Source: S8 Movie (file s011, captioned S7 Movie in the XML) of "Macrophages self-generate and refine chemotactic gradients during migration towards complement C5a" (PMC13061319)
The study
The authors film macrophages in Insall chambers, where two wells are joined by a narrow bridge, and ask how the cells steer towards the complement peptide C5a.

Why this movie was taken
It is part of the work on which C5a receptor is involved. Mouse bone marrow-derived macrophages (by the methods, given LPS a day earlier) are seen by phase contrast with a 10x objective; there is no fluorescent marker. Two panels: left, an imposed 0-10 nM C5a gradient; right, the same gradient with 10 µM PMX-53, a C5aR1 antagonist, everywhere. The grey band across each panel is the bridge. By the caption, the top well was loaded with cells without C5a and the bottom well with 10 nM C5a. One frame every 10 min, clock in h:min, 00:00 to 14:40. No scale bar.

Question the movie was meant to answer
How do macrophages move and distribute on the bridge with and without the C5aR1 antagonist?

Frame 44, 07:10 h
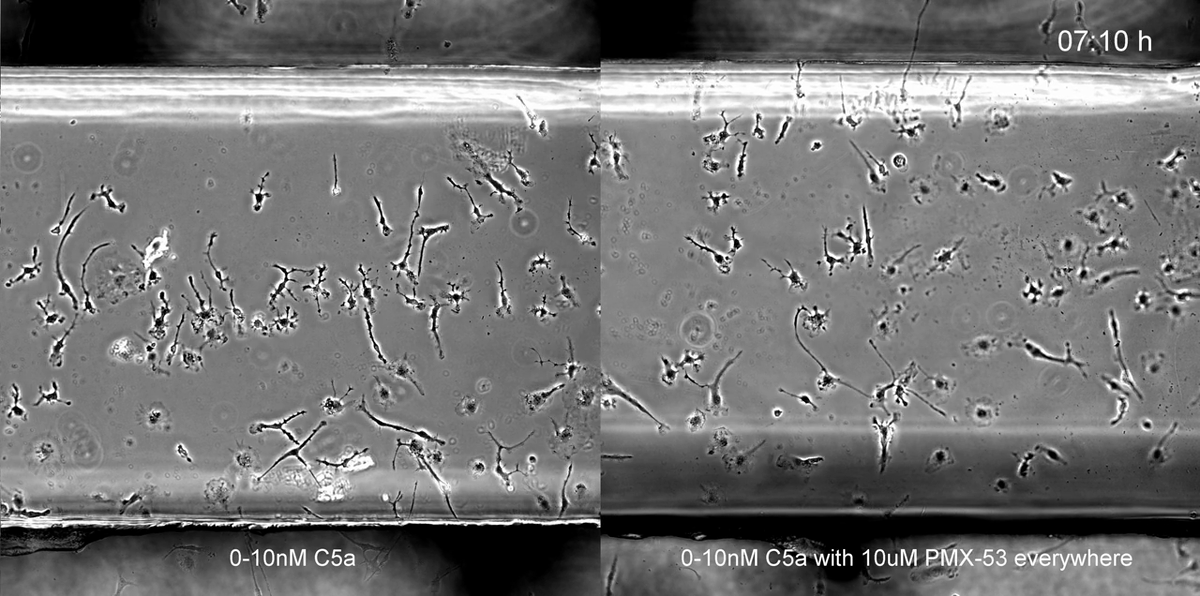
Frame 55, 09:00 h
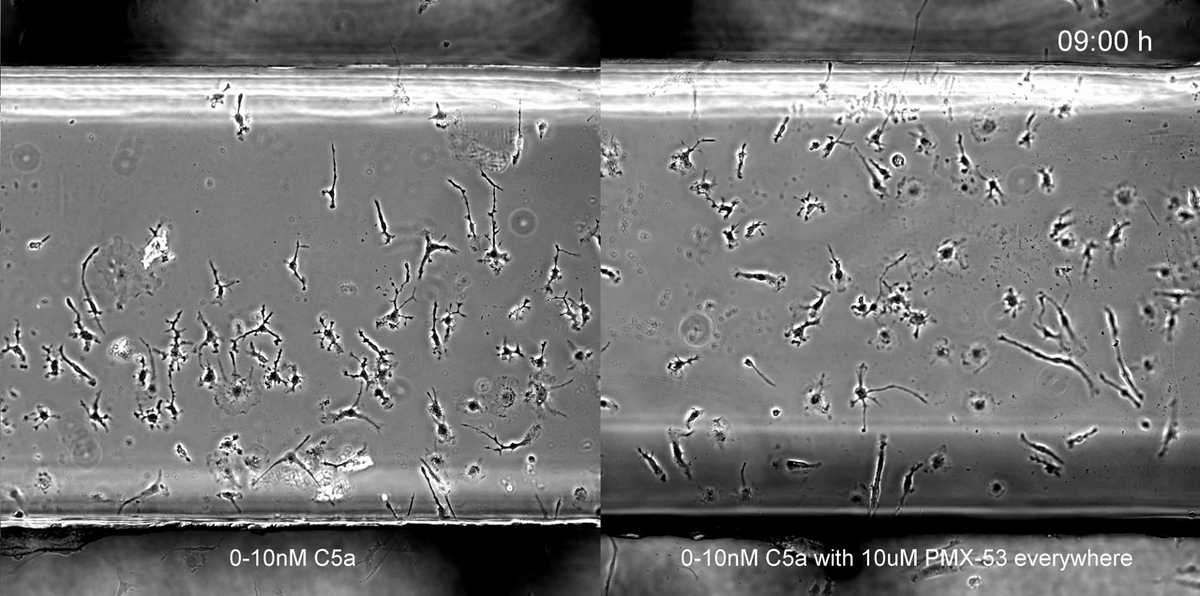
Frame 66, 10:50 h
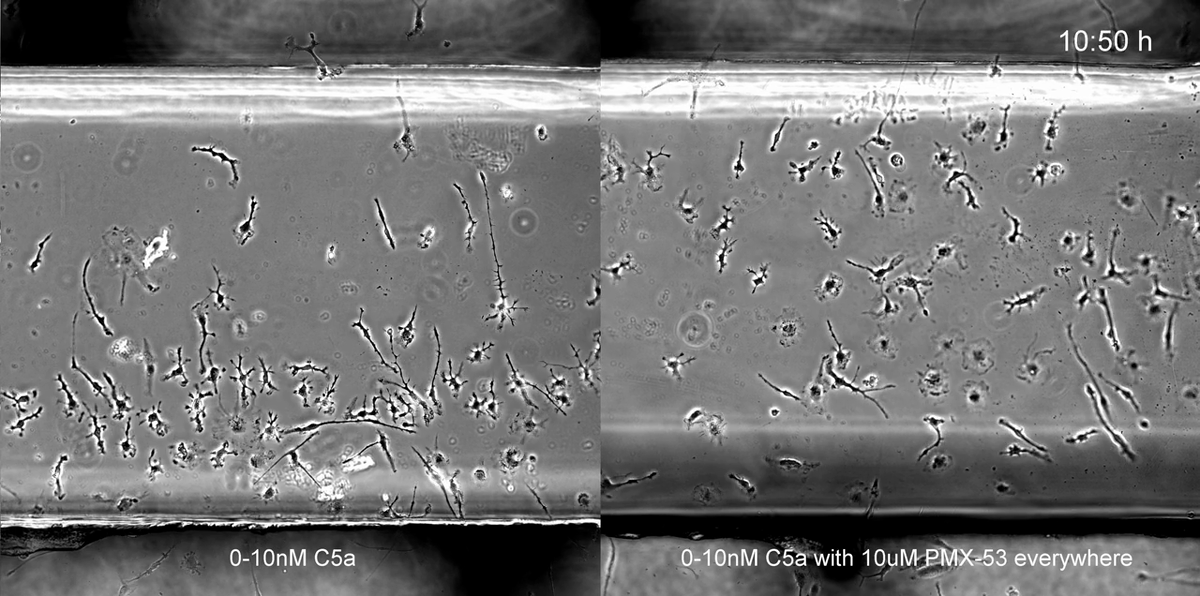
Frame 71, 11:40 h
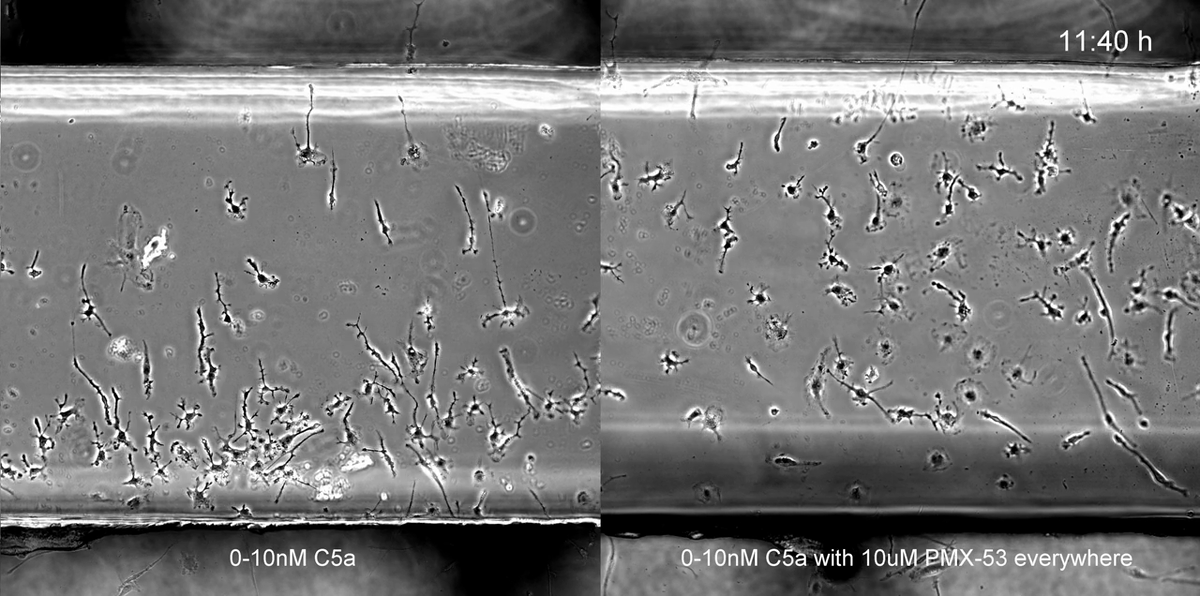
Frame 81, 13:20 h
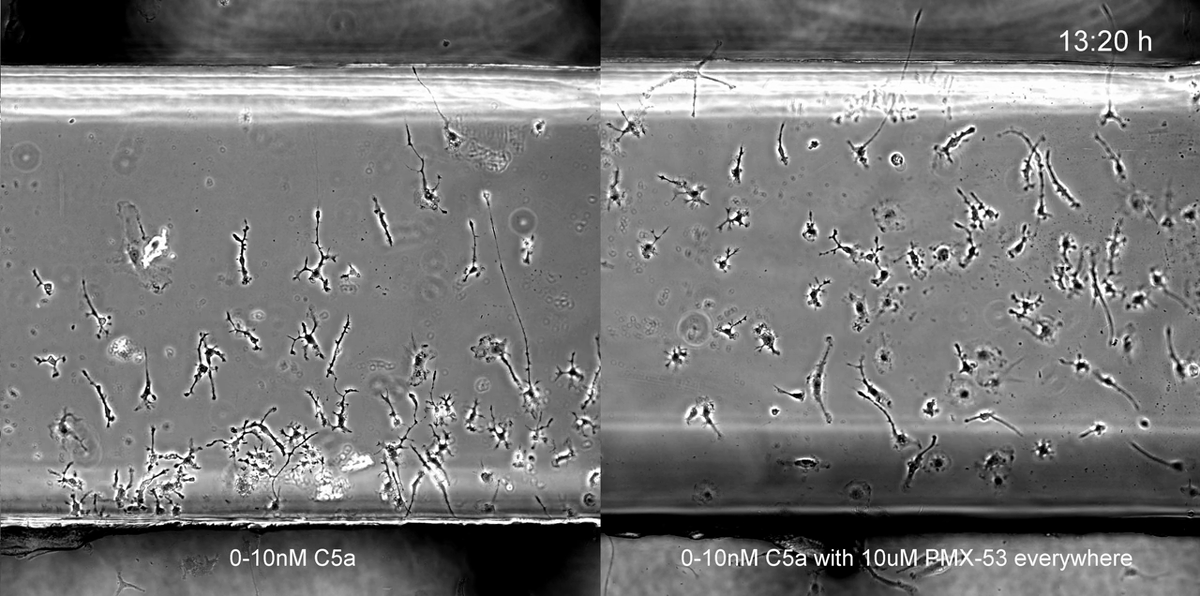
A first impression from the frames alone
The late PMX-53 row may start as a delayed entry pulse at about 07:00, hours before the row is visible. Seen: at about 06:40-08:20 many treated cells line up just inside the cell-well edge, roughly three hours after the comparable influx without antagonist. The upper third then stays well populated, a loose row is visible by 12:30-13:20, and it nears mid-bridge by 14:40. Inference: blockade may delay and slow one continuous wave rather than steering switching back on at 12:30. Gradual antagonist loss, partial blockade, a weaker receptor or a slowly self-made gradient would fit. I have not traced row members back individually.

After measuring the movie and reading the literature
Blocked macrophages form a late, loose band
In the one chamber where the main C5a receptor was blocked, macrophages trickled onto the bridge with no burst at 7 hours, gathered in its upper third, and moved on as a loose band from about 11-15 hours, some 6-10 hours later than untreated cells in most parts of the bridge.

The tests that would settle the cause (PMX-53 without C5a, C5aR1-null cells, a second treated chamber, C5a imaged under PMX-53) are not in these movies. What follows is one chamber.

Untreated macrophages cross this bridge as a tight wave, bunching near the cell well at about 4 h and reaching the far side at about 12 h. The first reader proposed that, with the C5aR1 antagonist PMX-53, a similar entry pulse at about 07:00 slowly becomes the loose row seen after 12:30.

The pulse is not there. Cells lie along the edge at 06:40-08:20, but as many lie there before and after (28.6, 29.1, 28.9). Entry is a trickle from 2 to 16 h. The busiest 100 minutes at one line does fall near 07:12, but uniform entry does as well in 63% of simulations; the same test detects the untreated influx. Of 15 row cells traced by eye, 3 entered in the proposed window, 5 entered at other times, 5 were already on the bridge and 2 are uncertain.

A late sweep is there, less cleanly than in untreated cells. The upper third fills to about 15 cells by 9-11 h and empties to about 4 by 15 h. Every strip peaks later than untreated, by 5.7-13.5 h, and in S8, the same experiment continued, the band reaches the lower bridge by 21:50. Against it: strip peaks are out of order (20.3 h before 17.8 h), bunching is significant at only two inner lines (p 0.036, 0.019, uncorrected) and not at the next two, and the left third shows no band. Upper-zone cells drift down at 4-7 px/h until 12 h and about 15 px/h at 12-15 h, but the intervals overlap and deeper zones show no clear rise. A weak downward bias exists from the start.

My preferred reading, inferred, is incomplete blockade: the receptor that senses C5a also removes it, so weak uptake means a usable gradient takes longer to form. The paper reports cosine falling from 0.4 to 0.2, uptake falling by >60% and a delayed wave at high C5a; a model from the same field predicts a delay when clearance is limiting. Fig 6 does not plot PMX-53 behaviour against time. Drug loss remains possible, although the compound acts for about 18-20 h on human macrophages. Cells without C5a also enter late but stay densest at the edge.

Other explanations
1) Delayed entry pulse at 07:00 as written: about 8%. For: busiest window at one line does fall there and 3 of 15 traced cells entered then. Against: flat edge counts, entry compatible with uniform, mixed entry times. 2) Gradual loss of active PMX-53, steering returning over 10-14 h: about 20%. For: velocity rise at 12-15 h in the upper zone, 2 of 15 parked cells released. Against: drug in excess everywhere; the same compound (3D53) acts for about 18-20 h on human macrophages after washout, but mouse cells and drug stability in this culture are untested. 3) Other attractant or receptor (C5aR2, LTB4, ATP): about 10%. Untested in this movie; the authors report no LTB4 by mass spectrometry and faster chemotaxis with apyrase. 4) Random spreading, local crowding and chance clustering: about 12%. For: no-C5a cells also enter late; the treated band is absent from the left third, out of order in strip peaks and weak in significance. Against: the no-C5a panel stays densest at the edge with no clearing behind (43, 23, 8, 2 cells by strip at 18 h), whereas the treated upper third empties. That comparison is between chambers that started differently (bare versus already populated bridge). Artefact: raw drift is at most about 8 px, mostly early, and was registered out.

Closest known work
Nearest opened: PMC7066204 (by passages): model in which cells that cannot clear attractant fast enough wait and then form an ordinary wave. Same logic; there the attractant dose is varied, not the receptor blocked. PMC13061319 (source, opened): same movie; reports weaker steering with PMX-53 and a delayed wave at high C5a, but not wave timing under PMX-53. Left as new: only the timing of the treated band in one chamber. PMC4837355 (opened by passages): 3D53/PMX53 is insurmountable, acts about 18-20 h and blocks 16 h human macrophage migration; end-point, no wave, and its full block contrasts with the partial effect here. PMC5970165 (opened by passages): PMX53 assay in mouse, pseudo-irreversible; no chemotaxis seen in the passages. Abstract only: PMC5665449 (raising LPA delays melanoma migration rather than abolishing it), PMC4794234 and PMC4196730 (self-generated waves).

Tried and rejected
Kymographs of dark area showed the untreated ridge clearly and only a faint treated one; the longer S8 movie made the treated band clearer in the centre and right, but not in the left third. The hourly 'ridge position' in the treated panel jumps between bands after 15 h (230 to 358, later back to 338), so I give no treated wave speed. Automatic linking breaks in the crowded right part of the row, so entry times rest on by-eye tracing of 15 cells, mostly left and centre of the row; most right-hand row cells were not traced. Edge counts include debris in the bright band, so I relied on line crossings and strips further in. Call budget ran out before S3 could be measured; no further test could be run at resubmission.

